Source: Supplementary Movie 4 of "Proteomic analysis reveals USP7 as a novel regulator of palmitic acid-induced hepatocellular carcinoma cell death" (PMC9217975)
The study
The authors treat HepG2 cells, a human hepatocellular carcinoma line, with palmitic acid (PA), a saturated fatty acid, as a model of lipid overload in liver cells. They use proteomics, cell-cycle analysis and imaging to ask how the cells respond.

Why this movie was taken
It is one of a set of live recordings comparing cells given 0.5 mM PA with cells given control vehicle; this one is a PA-treated cell. The cells transiently express H2B-mCherry (red), which labels the chromosomes; the grey image is bright-field. Before filming, cells were held in 400 nM nocodazole for 16 h to enrich for prometaphase, washed twice, then placed in PA medium. Single panel, confocal time-lapse with a 63x oil lens at 37 °C and 5% CO2. The methods give about 5 min between frames; the printed clock runs from 0 to about 9 h 29 min over 98 frames (about 5.9 min per frame). Scale bar 25 µm.

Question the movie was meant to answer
How do the chromosomes behave over time in a cell exposed to PA, and what becomes of the cell?

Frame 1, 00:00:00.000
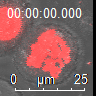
The rounded HepG2 cell is stalled in a prometaphase-like state, its chromosomes condensed but not aligned. H2B-mCherry, built into nucleosomes, shows the chromatin as a jagged mass about 16 µm across with projecting lobes and small gaps, lacking the smooth outline of an intact nucleus or the narrow bar of a metaphase plate. Bright-field shows a circular cell margin about 25 µm wide, as expected when the mitotic cortex tenses and adhesions loosen. The neighbour's smoother, rounded chromatin edge probably belongs to an interphase nucleus, though it is cut off. The signal is saturated, so individual chromosomes and degree of compaction cannot be judged.

This state fits the nocodazole hold. From other work, the drug depolymerises microtubules; unattached kinetochores then keep the spindle checkpoint on, restraining APC/C so that cyclin B and securin persist. After washout, tubulin normally regrows into a spindle within tens of minutes, chromosomes congress, and anaphase and cytokinesis follow, often within an hour or two.

The experiment asks whether a cell loaded with palmitic acid can complete that recovery, or instead stays arrested, missegregates, slips out of mitosis undivided or dies. Sixteen hours of arrest could itself cause damage, so the vehicle control matters. This frame is the starting point and shows no palmitate effect yet.

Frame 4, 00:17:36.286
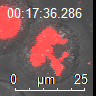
The cell stays in mitosis, but its chromosomes are now being actively rearranged, which suggests that microtubules are regrowing after the washout and pulling on kinetochores. Over about 12 minutes a cleft opens through the H2B-mCherry mass, leaving two roughly parallel blocks of nearly equal area, their centres about 7 µm apart. Equal, parallel halves resemble early anaphase, so that reading deserves testing. It fails by 17 min: the blocks do not part further but rejoin, the far one reshaping into arms that reach from the near band around a chromatin-free pocket. The visible chromatin area falls only about a tenth between these two frames, so loss from the focal plane explains little of the change. The cell margin also remains round, with no cleavage furrow.

The band may be a partial metaphase plate, with the arms being chromosomes not yet congressed. A branched pattern around an empty pocket would also suit a multipolar spindle, with a pole in the gap, which is known after long nocodazole holds. Neither spindle nor centrosomes are labelled, so this is a guess. Nothing yet points specifically to palmitate.

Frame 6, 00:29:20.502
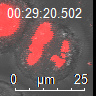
The cell now sorts its chromosomes into two unequal groups, which strengthens the case for a regrown spindle that is aligning most of them but failing to gather the rest. The H2B-mCherry band on the neighbour's side narrows into a straighter bar, about 16 µm long and 5 µm wide, much like a metaphase plate seen edge-on. The arms that joined it to the far chromatin separate in turn, the lower by 23 min and the upper by 29 min, leaving two or three clumps across a gap of about 3 µm at its narrowest. These clumps now make up roughly a quarter of the visible chromatin.

The groups' centres lie about 9 µm apart, up from 7 µm at 12 min, so some separation has occurred. Anaphase remains unlikely, because this is slow and very unequal, and the round cell shows no furrow; an aligned plate in the vehicle recording splits into equal groups 10 µm apart within about 5 min. The clumps could be uncongressed chromosomes held around a pole in the gap, or part of a multipolar array; links outside the focal plane remain possible. Poorly attached kinetochores there would probably keep the checkpoint on. Palmitate's contribution cannot be separated from nocodazole's aftermath.

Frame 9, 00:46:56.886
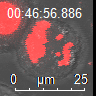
The cell stays in mitosis and keeps rearranging its chromosomes without resolving them into one plate, so alignment now looks stalled rather than progressing. The far H2B-mCherry clumps merge into a strip by 35 min, break apart by 41 min, and by 47 min form a curved strip about 8 µm long, with two pieces of 2–3 µm lying separately in the gap. This reshuffling suggests that microtubules still move chromosomes but do not capture them stably, though chromosomes drifting through the confocal plane could contribute.

The main bar also broadens from about 5 to 7 µm and becomes lobed, so the narrowing I took as improving alignment was not sustained. It may have tilted, or loosened as chromosomes lost stable attachment. The centres of the two groups reach about 10.5 µm apart by 41 min and then stop separating. At roughly 0.1 µm per minute this is far slower than the vehicle cell's anaphase, and with the unequal groups and the round, unfurrowed cell it argues against anaphase, though slow, unequal separation of chromosomes has occurred. A multipolar spindle and persistent checkpoint signalling remain plausible, but neither is visible.

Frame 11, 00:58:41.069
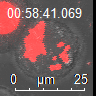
The cell is still in mitosis nearly an hour into filming, and its smaller chromosome group is scattering rather than joining the main mass. By 53 min the two loose H2B-mCherry pieces are no longer separate, and the far strip has become a branched figure with its lower end almost detached. By 59 min that group lies as four pieces, and the detached end, about 4–5 µm long, has shifted roughly 3 µm back toward the main mass without reaching it. This net drift is slow compared with congression in other cells, typically around a micron or more per minute, so these chromosomes probably lack sustained, productive spindle attachment; focal-plane changes could account for some pieces parting or merging.

The main mass becomes a wedge, about 8 µm across at its forked wider end. The fork would suit a multipolar spindle, but a tilted plate could look similar. The cell stays round without a furrow, consistent with continued checkpoint arrest.

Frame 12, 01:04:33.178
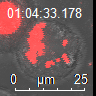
The cell remains in mitosis, and its stray chromosomes are moving in different directions, which argues for local microtubule forces rather than drift of the whole group. The lowest H2B-mCherry clump moves another 2 µm or so toward the main mass, narrowing the gap from about 4 to 2.5 µm, so "scattering" was too simple for this group. At roughly 0.4 µm per minute, this is still slow net congression. A small piece behind it shifts about 1.5 µm the other way, while the far strip shortens from about 7 to 4 µm, through breakup or movement out of focus.

The main mass narrows again to about 6 µm across its middle, but keeps its forked end, where a small gap opens. Together, the bar and the stray pieces curve around a smooth, granule-poor zone. In other human cells the mitotic spindle sits in a zone largely free of membranes and organelles (PMC9066052), so this zone suits a spindle or aster of some kind without telling bipolar from multipolar. With chromosomes still unaligned and no furrow, the checkpoint is probably still on.

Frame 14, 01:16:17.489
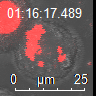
The cell stays in mitosis but is gathering its chromosomes a little more, apparently into separate groups rather than a single plate. The lower H2B-mCherry clump closes to about 1.2 µm from the main mass by 70 min, then stalls without joining it. It also shrinks from about 3.5 to 2.3 µm across, perhaps because some of it left focus. Meanwhile the upper far piece travels 2–3 µm along the edge of the granule-poor zone until it nearly touches its neighbour, while staying 5–6 µm from the main mass. Convergence away from the main mass suits a second attachment site, such as an extra spindle pole, though this remains a guess.

The main mass shortens from about 15 to 13 µm and its forked end recedes, so it is tightening or tilting. The small piece I saw moving outward has faded, probably out of focus, and is weak evidence for opposing forces. The round, unfurrowed cell still gives no sign of anaphase.

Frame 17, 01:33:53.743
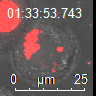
The cell is still in mitosis after 94 min, and nothing in this interval shows its stray chromosomes joining the main mass. The lower H2B-mCherry clump holds its position at 82 min, then fades where it lies by 88 min, leaving a faint haze. The lower far piece likewise breaks into weak specks. Fading in place, without travel to the main mass, suggests that these chromosomes left the focal plane rather than congressed. The pairing of far pieces did not last in view, so my case for a second attachment site is weaker.

One compact clump, about 3 µm long, persists some 5–6 µm from the main mass across the granule-poor zone, so at least some chromosomes remain unaligned. The main mass shortens from about 13 to 11 µm and bulges toward that zone, perhaps through tilting or local spindle pull. The cell remains round and unfurrowed, consistent with continued checkpoint arrest. Palmitate's contribution remains unresolved.

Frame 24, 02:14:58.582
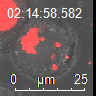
The cell remains in mitosis at 2 h 15 min, and its chromosomes are becoming more dispersed, so the gathering I described at 76 min did not lead to alignment. By 100 min an H2B-mCherry clump comes into view among the lower far specks, so chromosomes there had left focus rather than congressed. It lies about 4 µm from where the clump beside the main mass faded, and that one does not return in its old place. The far clump elongates by 106 min and then divides, and one fragment travels roughly 2 µm outward toward the cortex. Meanwhile the main mass extends an arm into the granule-poor zone, opens small gaps, and by 135 min a piece about 2 µm across lies beside it.

With chromosomes now ringing that zone, an aster inside it seems plausible, in either a multipolar or a monopolar spindle. Cohesion fatigue could also scatter pieces: in human cells held in metaphase, some sister chromatids separate and scatter on the spindle, and the checkpoint turns on again (PMC3149067). Chromatids cannot be resolved here, and this cell never formed a full plate. The round, unfurrowed cell still fits checkpoint arrest, now beyond the usual washout recovery time; that delay alone does not implicate palmitate.

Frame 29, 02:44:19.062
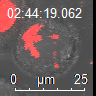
The cell is still in mitosis at 2 h 44 min, with microtubules probably pulling its main chromosome group into separate arms rather than one plate. By about 153 min, the H2B-mCherry mass has opened into a three-armed figure, and by 158 min it is about 12 µm long, up from roughly 10 µm, with two bays facing the granule-poor zone. Branched plates of this kind are known from multipolar spindles, where chromosomes line up between several poles, so that explanation gains ground over a monopolar one. Tilt could still contribute, and no pole is visible.

The piece beside the mass merges with it by about 153 min; a similar piece stands apart at 158 min, then is no longer separate. The upper far clump moves out slightly, then back, and its gap to the middle arm narrows to about 2–2.5 µm, suggesting changing attachment. The lower clump remains stranded. The fragment I described travelling toward the cortex vanished within one frame, so its outward movement is uncertain. The round, unfurrowed cell still fits checkpoint arrest.

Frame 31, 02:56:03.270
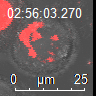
The cell is still in mitosis at 2 h 56 min, and its main chromosome group is loosening further, as expected if chromosomes are pulled toward different sites without settling on one plate. Small gaps at the base of the middle arm at 2 h 50 min give way to a cleft about 3 µm long, leaving that arm joined mainly at one end. The lower arm thins to a neck of about 1 µm, nearly isolating the clump at its tip. These splits suit an unstable multipolar array or cohesion fatigue, but tilt could also expose gaps.

Allowing for drift of the whole field, the lower stray H2B-mCherry clump moves about 2.5 µm inward from the cortex, so "stranded" was too strong. Faint chromatin now partly spans its gap with the lower arm, while the upper clump remains separate. Chromosomes thus more nearly ring the granule-poor zone, without merging into one plate. The unequal groups and unfurrowed cell still argue against anaphase.

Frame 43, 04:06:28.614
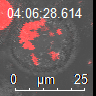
The cell is still in mitosis after 4 h 06 min, rearranging its chromosomes slowly without aligning them. The main H2B-mCherry group pulls back together: the cleft beside its middle arm closes to a small gap, and the lower arm's tip retracts about 3 µm. The loosening I described at 2 h 56 min was therefore at least partly reversible, or due to tilt.

The stray chromosomes do not follow. The upper far clump draws out into two lobes by 3 h 08 min and parts by 3 h 37 min, its outer piece shifting about 2 µm toward the cortex by 3 h 55 min. Near the lower arm, a strip comes into view by 3 h 20 min and persists, about 5 µm long, while the lower far pieces gather into one clump by 3 h 49 min. These groups still ring the granule-poor zone, fitting several microtubule attachment sites, perhaps a multipolar spindle, though focal changes contribute. The round, unfurrowed cell and separate chromatin clumps show no mitotic exit or death, so checkpoint arrest probably continues; palmitate's role remains unresolved.

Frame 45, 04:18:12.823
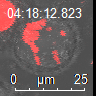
The cell remains in mitosis, and its main chromosome group takes in one neighbouring stray strip, probably because microtubules are lining these chromosomes up along a shared axis. After allowing for drift of the whole field, the lower arm narrows and extends about 1 µm toward the strip, which holds its place. By 4 h 12 min the two nearly touch, and by 4 h 18 min H2B-mCherry links them into a tapering arm about 9 µm long. My remark that the strays were not joining therefore no longer holds for this strip, although overlap in the focal plane could mimic a link.

The lower far clump becomes a strip about 5 µm long, roughly parallel to this arm, either by aligning or turning. The pair resembles anaphase, but the strips did not split from one plate and are not moving apart. Bent or separate plates in a multipolar spindle fit better, though poles remain unseen. The upper stray persists and no furrow forms, consistent with continued checkpoint arrest.

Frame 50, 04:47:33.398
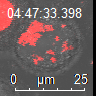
The cell is still in mitosis at 4 h 47 min, but its chromosome arrangement is breaking up, as if the microtubules holding it no longer pull stably. The tapering lower arm persists until 4 h 30 min, then parts at its neck by 4 h 36 min. Its upper part is drawn into or turned toward the main mass, leaving a gap of about 3–4 µm, so the alignment I inferred at 4 h 18 min was only temporary. The far strip separates quickly, between 4 h 36 and 4 h 41 min, and by 4 h 47 min about six H2B-mCherry clumps, mostly 2–4 µm across, are spread around the granule-poor zone.

The main mass also swings toward an oblique axis, so the spindle or cell may have rotated, bringing other chromosomes into focus. Cohesion fatigue or a collapsing multipolar array could equally produce this scatter. Pieces spread in several directions without a furrow do not suit ordinary anaphase, and chromatin shows no rounding into nuclei, so checkpoint arrest probably continues.

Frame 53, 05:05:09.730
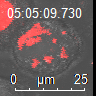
The cell stays in mitosis, and its scattered chromosomes now hold together as a loose ring instead of dispersing further, so "breaking up" at 4 h 47 min overstated the loss of order. The two lower far H2B-mCherry pieces join by 4 h 53 min into one clump about 3.5 µm across, which persists, though they may have been linked just outside the focal plane before.

The stray groups shift mostly in the same direction, by roughly 1–2.5 µm. That suits drift plus a slight turn of the whole array better than separate pulling on each clump, and suggests that something, perhaps a shared microtubule array, still couples them around the granule-poor zone.

The cell surface also begins to change: by 5 h 05 min the side away from the neighbour loses its circular curve and forms a blunt corner, so the cortex there may be relaxing, contracting unevenly or regaining adhesion. The main mass meanwhile splits along its length, a small hole at 4 h 59 min becoming a cleft between an outer band and an inner arm. Similar clefts have closed before, so this is not evidence of anaphase. Without a furrow or rounded nuclei, continued checkpoint arrest remains likely.

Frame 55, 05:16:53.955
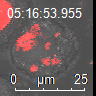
The cell stays in mitosis, and one stray chromosome group now moves independently, which suggests microtubules still exert local pull and weakens my view that drift and slight turning explain most movement. Allowing for drift of the cell, the outermost far clump travels about 3 µm inward over 12 minutes, while its lower neighbour shifts less than 1 µm. Their H2B-mCherry gap closes from just over 2 µm to a few tenths, leaving them side by side in a strip about 7 µm long. The upper strays also move roughly 2 µm, so a roll of the whole array may contribute.

This pairing could be local alignment between poles, but such links have been temporary before. The main mass's cleft narrows again, arguing against lasting separation, while its side arm fades in place, probably leaving focus. The granule-poor zone still separates the groups. The cell's free side stays angular rather than circular, but no inward fold lies between the chromosome groups, so this is not a cleavage furrow. Arrest without alignment probably continues, with palmitate's role unresolved.

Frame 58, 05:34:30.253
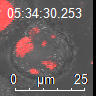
The cell stays in mitosis, and its chromosomes tighten within separate groups rather than coming together on one plate. The main H2B-mCherry mass closes its cleft step by step and becomes a solid block about 7–8 µm long by 5 h 34 min, so that split was again reversible and not sister separation. Its upper lobe moves the other way, dimming and staying joined only by faint specks, either losing its link or leaving focus.

The paired far clumps fuse by 5 h 23 min and remain one body, which shortens from about 7 to 6 µm. This pairing has now held for three frames, giving modest support to a second local site of microtubule attachment, probably in a multipolar spindle. The lower stray still sits about 5 µm from the main mass, across the granule-poor zone.

The cell surface changes further: its free side comes to a point and a thin, uneven fringe now shows outside the dark cell edge, perhaps small ruffles, blebs or retraction fibres. One flattened side is not a furrow, and with no nuclear rounding checkpoint arrest probably continues, though a cell losing its smooth mitotic shape may be under stress.

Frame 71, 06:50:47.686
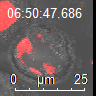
The cell stays in mitosis and draws out its main chromosome group around the granule-poor zone, with no sign of gathering into one plate. From about 6 h 27 min a bay opens in the solid H2B-mCherry block. One side then extends, mostly by 6 h 39 min, as a thin arm along the zone's edge, while the inner side frays into specks. The lower stray lengthens from about 3.5 to 5 µm along the same curve, so the gap to the arm narrows from roughly 5 to just under 3 µm.

This arc could form if microtubules radiating from within the zone push chromosome arms outward, so a monopolar-like array now seems about as plausible as a multipolar one. Tilt could also reveal the arm. The far clump stays together and becomes more compact, suggesting stable local attachment. The inner upper stray meets the faint upper lobe by 6 h 27 min, but both then fade, probably partly leaving focus.

The cell surface grows rougher: the fringe on the free side persists and a slender process 2–3 µm long projects from it by about 6 h. This could be a small bleb, ruffle or retraction fibre, and is much smaller than a death lobe. Without a furrow or rounded nuclei, checkpoint arrest probably continues.

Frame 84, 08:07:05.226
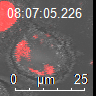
The cell stays in mitosis past 8 h, but its chromosomes move little over these 76 minutes, as if the array has settled into a stable, unaligned arrangement. The clearest change is local: the lower stray lengthens along the edge of the granule-poor zone from about 5 to 6.5 µm or more, and from 7 h 20 min its H2B-mCherry touches that of the far clump, which hardly moves. The contact is thin and comes and goes from frame to frame, so it could be shared attachment to microtubules on that side or simple overlap.

The main group becomes two-pronged as its frayed inner side fills in, by about 7 h 32 min. Its gap to the stray closes to about 2 µm and then reopens to 3–4 µm, so the continuous arc I described was not completed; that weakens the case for a single monopolar ring without excluding it. A small chromatin piece reappears near the upper cortex by 7 h 20 min, probably returning to focus. The free side keeps its rough fringe, while granules crowd the cell's edge around a smooth interior that has become brighter in bright-field, perhaps because the cell is rounding up in depth or condensing. Reduced movement could mean stabler attachments or a failing cell; without a furrow, nuclear rounding or large blebs, neither exit nor death is evident.

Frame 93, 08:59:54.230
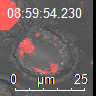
The cell remains in mitosis at 9 h, with its chromosomes held in nearly the same separate groups, so the settled, unaligned arrangement continues. After allowing for a drift of about 1.5 µm shared by the cell and its neighbour, the main H2B-mCherry group changes mostly at its fork: the inner prong fades by 8 h 42 min, leaving a rounder lobe and a thin outer prong. Those chromosomes may have retracted or left focus. One rounded lobe with ragged edges is not evidence of a re-forming nucleus.

The lower stray and far clump still look like one curved figure, but their junction is faint and parts repeatedly, as at 8 h 25 min, so it says little about shared attachment. The chromatin as a whole also grows dimmer and more speckled, while the neighbour's nucleus stays saturated; bleaching, loss of focus or loosening could each do this. The rough fringe with its small process persists on the free side. Without a furrow, large blebs or clear decondensation, continued checkpoint arrest remains likely, with palmitate's role unresolved.

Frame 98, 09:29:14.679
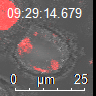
The cell ends the recording probably still in mitosis, with its chromosomes unaligned and no plain anaphase, furrow, rounded nuclei or large death blebs after nearly 9.5 h. Its main H2B-mCherry group shortens from about 7 to 6 µm as the outer prong fades, mostly in the last frames. A small hole opens and closes within it, and the chromatin keeps dimming: strongly labelled pixels are now about a fifth of its area, against four-fifths at the start. Focus, bleaching or slight loosening could cause this, so it is not proof of decondensation or breakdown. The junction of the far clump with the curved strip thins to specks, so my case for shared attachment weakens again. The upper pieces barely move.

The cell is no longer the smooth disc that entered the recording. Its free side is angular and fringed, granules line its edge and its interior is bright, changes that suggest a deteriorating cell without showing death.

Overall, microtubules probably regrew enough to move chromosomes, but not into a bipolar spindle that could satisfy the checkpoint. Persistent arrest is the simplest reading, though neither spindle nor checkpoint was labelled. The cell's eventual fate is unknown, and one cell cannot separate palmitate's effect from damage caused by 16 h in nocodazole.

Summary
Mitotic cells divide after microtubules capture and align every chromosome; unattached kinetochores keep the spindle checkpoint on and, in other work, block anaphase. This HepG2 cell began after nocodazole washout with condensed, unaligned chromosomes. At 12 min they split into two nearly equal blocks that rejoined, and by 29 min they formed a bar and smaller far clumps, suggesting that microtubules had regrown. The two groups drew apart slowly, to about 10.5 µm by 41 min, and then stopped. Alignment stalled: by 1 h 04 min stray groups surrounded a granule-poor zone, and by 2 h 44 min the main group was three-armed. Between 2 h 56 min and 5 h 34 min the groups repeatedly linked and parted without forming one plate. Movement slowed after about 6 h 50 min, and at 9 h 29 min separate groups remained around the zone.

From about 5 h the cell surface changed too: the free side became angular and fringed with small processes, and the interior brightened in bright-field. No clear anaphase or furrow was seen. Prolonged prometaphase-like arrest with a multipolar or monopolar spindle is the simplest reading, but the spindle, kinetochores and checkpoint were unlabelled, and late quiet could also mean failing viability.

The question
The movie answers this partly. It shows fairly clearly that this cell failed to align its chromosomes or divide during 9 h 29 min: the unaligned mass at 0 min becomes a bar with strays by 29 min, an open, branched group by 2 h 56 min, scattered clumps by 5 h 17 min and still separate groups at the end. The authors describe this cell as bypassing metaphase, segregating its chromosomes unequally and heading for death by mitotic catastrophe. Unequal groups and failure to form a full plate are visible. Anaphase is not: separation ran at about 0.1 µm per minute, whereas in the vehicle recording an aligned plate split into equal groups 10 µm apart within about 5 min and two daughters formed within the hour. Death is not seen either, though the rough margin and dimming chromatin may be early signs; in another palmitate recording one cell bulged into large lobes and a second shrank after showing a similar fringe, and both lost their H2B-mCherry signal.

A third palmitate-treated cell did enter anaphase after about 3 h with chromosomes still off its plate, so treated cells vary. The vehicle cells were already at or past the plate stage when filmed, so they are not a matched start. A few cells cannot show that palmitate rather than 16 h in nocodazole caused the failure.

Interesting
1. The smooth, granule-poor region is about as large at the end as at 1 h 04 min (roughly 80 µm² in this plane), but chromatin leaves much of it and its bright-field signal rises. In other human cells spindles sit in an organelle-free zone (PMC9066052), so a persistent spindle or aster is likeliest; a vacuole or swollen membrane compartment related to lipid stress is possible. Confidence that it persists is good, in its identity low. Labelling tubulin, centrosomes, ER and neutral lipid would distinguish these.

2. Chromosome groups join and separate repeatedly, then slow after about 7 h. This could reflect unstable attachments in an abnormal spindle or later loss of energy. Cohesion fatigue also fits long arrest with scattered chromosomes, which can last at least 8 h before death or exit (PMC3149067), but that state begins from a full plate, which this cell never showed. Confidence is moderate, because focus contributes. Z-stacks with kinetochore and tubulin labels, plus an ATP sensor, would test it.

3. Visible H2B-mCherry area falls to under a fifth, in two phases. It drops by about 70% in the first 94 min while the signal stays saturated, so chromosomes leaving focus or packing together are likeliest. After about 5 h the remaining chromatin dims and turns patchy. Interphase nuclei also dim over hours in another palmitate recording, so bleaching may contribute, alongside loosening or breakdown. Confidence in the late cause is low. Unsaturated volumetric imaging with cyclin B, phospho-H3 and caspase reporters would help.

